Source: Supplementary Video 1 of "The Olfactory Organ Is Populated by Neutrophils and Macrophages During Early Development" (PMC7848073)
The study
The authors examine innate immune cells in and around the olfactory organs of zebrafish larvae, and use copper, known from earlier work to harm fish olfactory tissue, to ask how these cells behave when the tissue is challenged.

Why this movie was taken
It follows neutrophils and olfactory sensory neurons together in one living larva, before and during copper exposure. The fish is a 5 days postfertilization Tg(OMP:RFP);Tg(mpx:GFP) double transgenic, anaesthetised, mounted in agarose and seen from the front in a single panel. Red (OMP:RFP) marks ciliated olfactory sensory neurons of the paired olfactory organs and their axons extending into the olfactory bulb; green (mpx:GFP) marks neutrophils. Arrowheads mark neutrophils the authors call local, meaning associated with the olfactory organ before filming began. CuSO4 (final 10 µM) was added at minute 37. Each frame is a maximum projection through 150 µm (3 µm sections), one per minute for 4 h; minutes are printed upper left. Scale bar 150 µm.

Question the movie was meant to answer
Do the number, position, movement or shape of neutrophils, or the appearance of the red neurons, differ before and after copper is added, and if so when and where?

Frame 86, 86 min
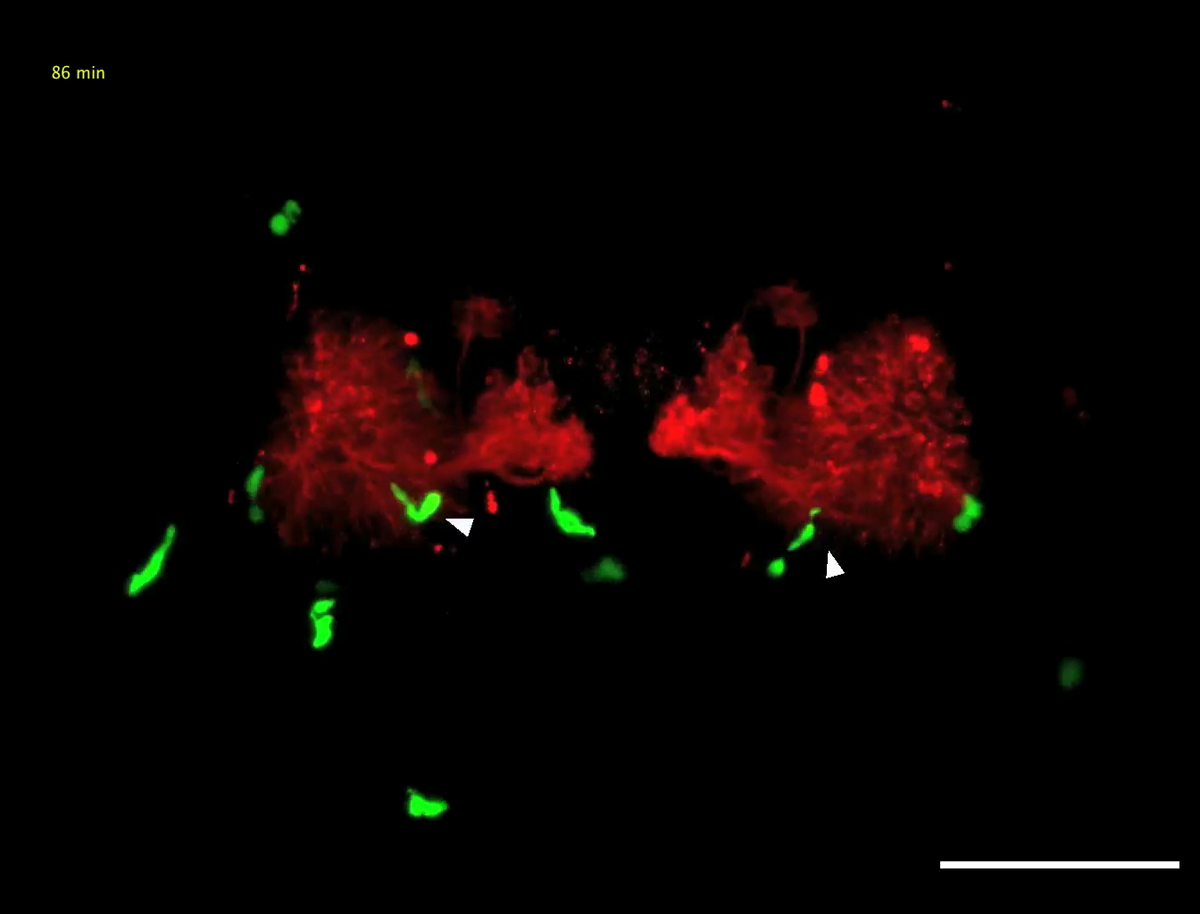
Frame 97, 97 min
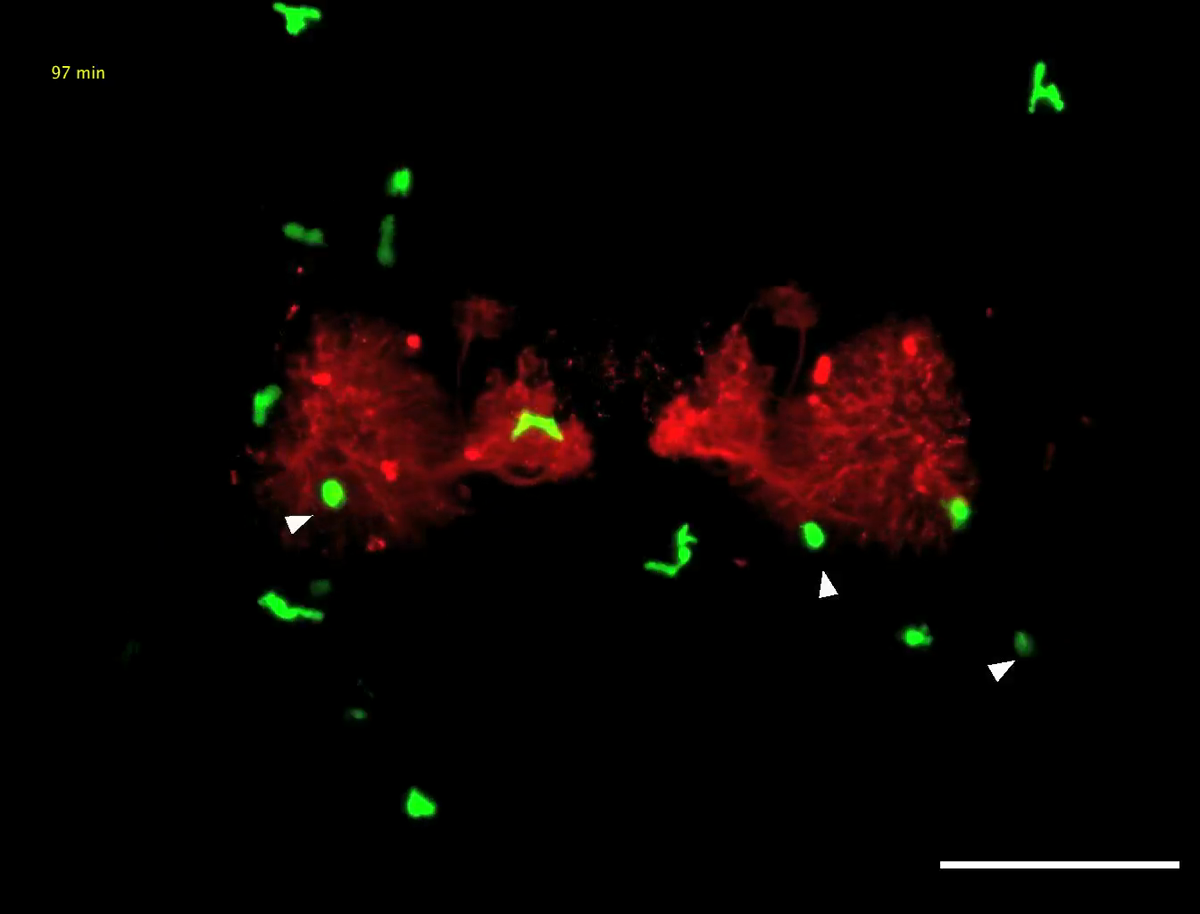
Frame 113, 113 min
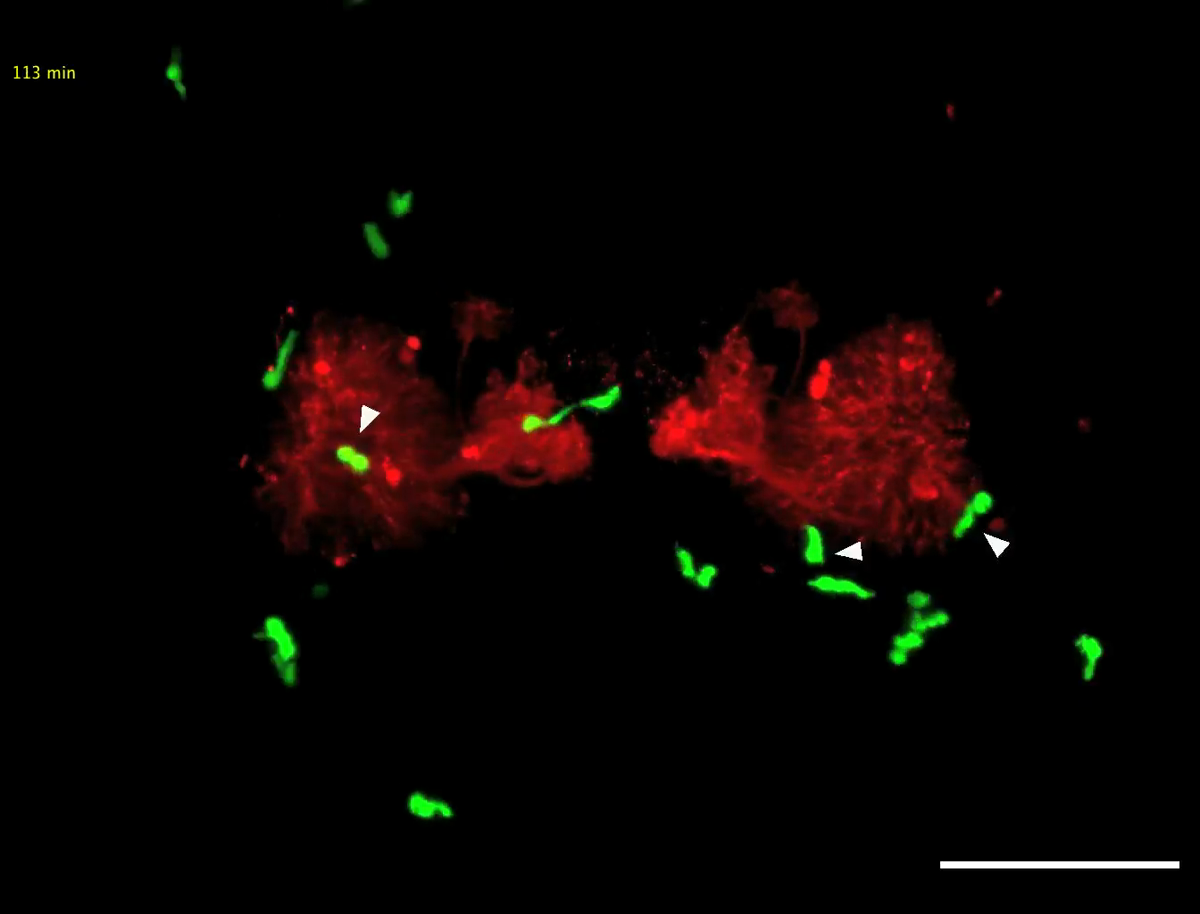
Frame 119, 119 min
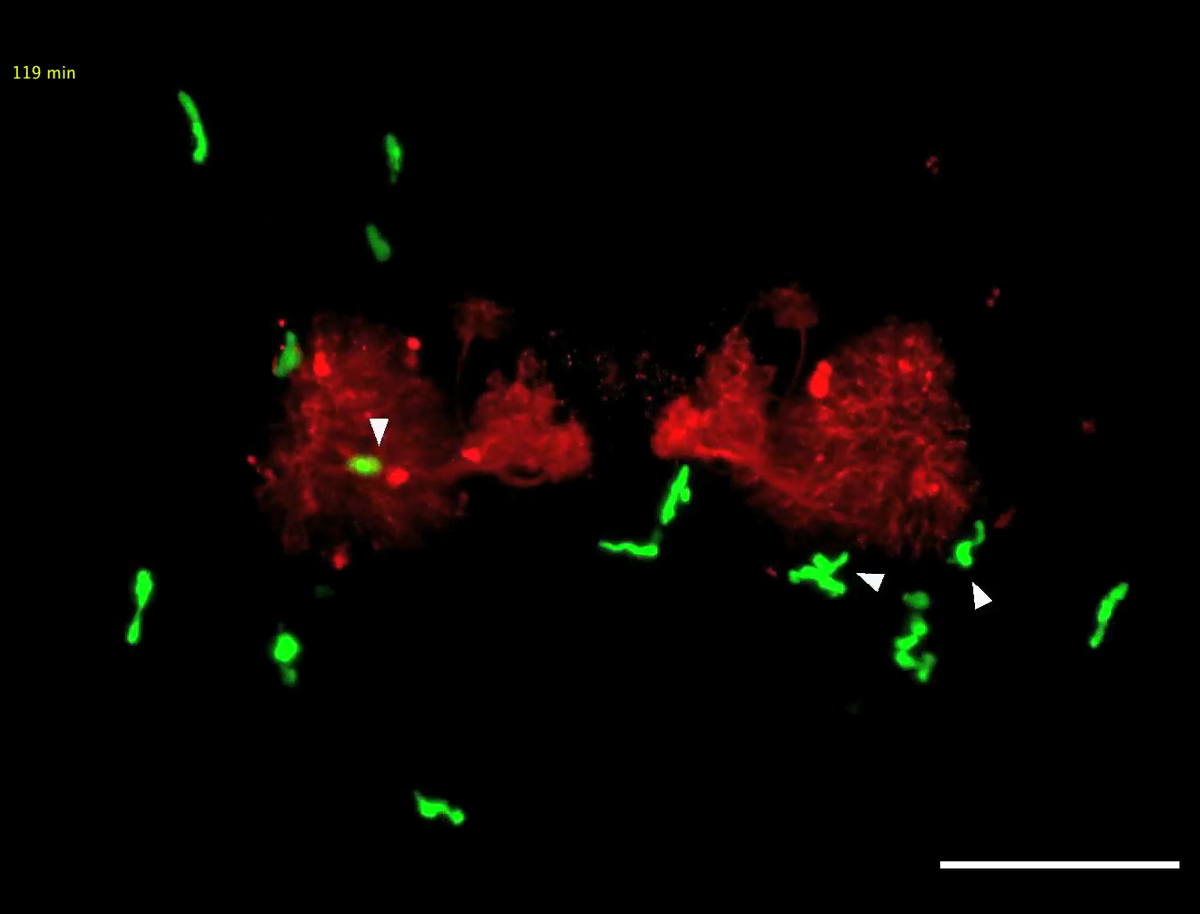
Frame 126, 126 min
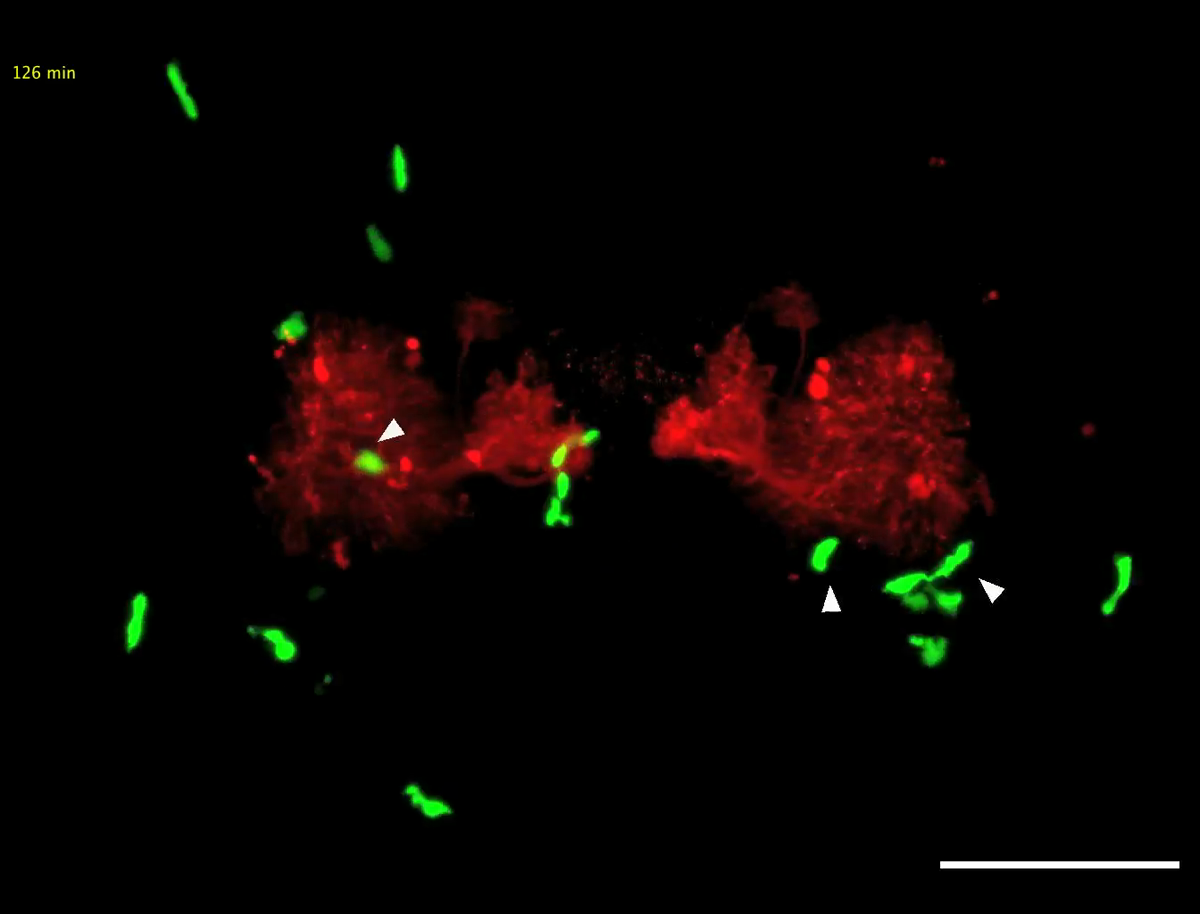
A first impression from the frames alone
Long-parked RFP bodies move onto the first organ before its neurons visibly dim. Frames: a beaded RFP streak dorsolateral to the first organ stays in place for over an hour, then reorients at about 82-86 min and extends down toward the organ margin by about 103-126 min. Over much the same interval, the string of bodies below the axon exit, present since the start, breaks up, and bodies appear on the axon bundle and rosette by 89-97 min. Neuronal RFP falls only after about 100-120 min. Two separate sites mobilising together about 40-60 min after copper suggests that debris-carrying phagocytes may respond before neuronal loss is detectable. Their identity is inferred, and a few bodies also moved before copper.

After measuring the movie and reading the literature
Red debris parcels reach damaged smell organ late
In one copper-treated fish larva, red parcels at three of three long-still sites outside one smell organ moved 40 to 70 minutes after copper, but fading had already begun in two of three patches measured on its nerve, so the parcels probably did not move first.

Two needed tests do not exist in the files: a macrophage marker in an OMP:RFP fish, and a copper-free larva. The one available test of repetition, Video 4, came out against: its bodies round and gather at the rim, with movement rising early, at 37-48, then settling. What follows describes one fish.

The movement is seen. Compact red bodies lie outside the first olfactory organ from the first frame, and 3 of 3 long-parked sites moved at about 76-106. The body below the axon exit held its place for 84 minutes, then climbed onto the exit in about three. The pair below the organ loosened from 76 and left at 87-90. The dorsolateral streak, already split at 61-65, dropped pieces at 80-87 and 98-106, and its bodies reached the organ edge by about 120. Drift was half a pixel or less to frame 101.

The release is not general. A small body at the mirror site below the second organ's exit stayed, and so did a bright body on the first organ's dorsal edge. The cluster on the axon exit had already moved before copper. Only 2 of 4 measured areas clearly exceeded their own pre-copper motility: around the first exit (8.5 to 23% large steps) and the mirror area (3 to 10%), but not the streak or the second organ's lateral rim.

The proposed order, debris carriers before neuronal loss, is unlikely. With bodies and neutrophils masked, 2 of 3 patches of the axon bundle began to dim by 41-48 and had lost about a fifth by 73-80, before the main departures; the third patch did not dim early. The rosettes lag, the second until about 140. OMP:YFP fades within about 20 minutes of copper in the authors' other movies, though some decline preceded copper there.

That the bodies are debris inside unlabelled macrophages is inference, about 60%. Macrophages sit in corresponding places in other fish, and the paper shows them swelling and engulfing OMP:YFP material. Against it, the bursts of about 13 µm/min exceed the paper's mean macrophage speed, and my unvalidated macrophage tracking showed no copper rise. Neutrophils touch some bodies and may shift them, but 2 of 3 departures had no green cell on them. A copper cause is untested.

The nearest opened paper is the source itself. Figure 5 shows this movie without these bodies being discussed; Figures 6-7 report the underlying phagocyte biology. Copper draws leukocytes to the lateral line within about 20 minutes. Only the delayed departure of parked bodies in one fish is left as new.

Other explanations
1) Neutrophils pick up or push the bodies (0.2; likely contributes locally). FOR: local neutrophil touches the exit cluster at 82 before it jumps, lies close to the lower pair at 87-88, and overlaps streak bodies at 106-118 and 126-136. AGAINST: 2 of 3 parked-site departures have no green cell on them; overlaps are in a 150 µm maximum projection.
2) Ordinary motility unrelated to copper (0.15). FOR: exit cluster moved before copper; streak and second-organ lateral rim do not clearly exceed their pre-copper level; mirror body stayed; not repeated in Video 4; one fish, no vehicle. AGAINST: sites fixed for about 80 min left within about 10 min of each other; second-organ bodies also shifted at 70-86 (whole-organ mean step 3.49 px at 73-84 versus 0.61-1.78 px in earlier bins).
3) Drift or mounting shift (<0.03): drift <=0.5 px to frame 101.
4) New unrelated fragments (0.05): excluded for the sub-exit body and streak, continuous in kymographs; possible for some rosette bodies after 95.

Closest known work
NEAREST, opened: PMC7848073 (source). Same tissue, copper and phagocytes; engulfment of OMP:YFP shown with a macrophage marker. LEFT AS NEW: only that RFP bodies present before copper left 3 of 3 parked sites beside one organ in one fish about 40-70 min after copper. PMC3022775 (opened, passages): 10 µM copper brings leukocytes to lateral-line neuromasts, response ~15 min, arrival ~20 min; different organ, no preloaded debris. PMC7820375 (opened, passages): local macrophages enter neomycin-injured neuromasts within 20 min and engulf debris; different toxin and organ. PMC6402705 (not opened, abstract only): debris-carrying microglia travel from an injured root back to distal CNS areas. PMC4912690 (not opened, abstract only): Drosophila corpse engulfment primes macrophages for later damage response; not tested here.

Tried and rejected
Tissue drift rejected. Duplicate-frame check first ran out of memory, then found none among rows 300-700. Second-organ bundle and bulb ROIs were misplaced on mostly dark pixels and are not used. Automatic macrophage steps gave no copper rise in Videos 2 and 3; the linker works in a crowded field and was not validated, so this is reported but is not a firm negative. The unmasked bundle trace is contaminated by passing bodies and was replaced by the masked one. No tool calls remained for further tests after the return of this report.

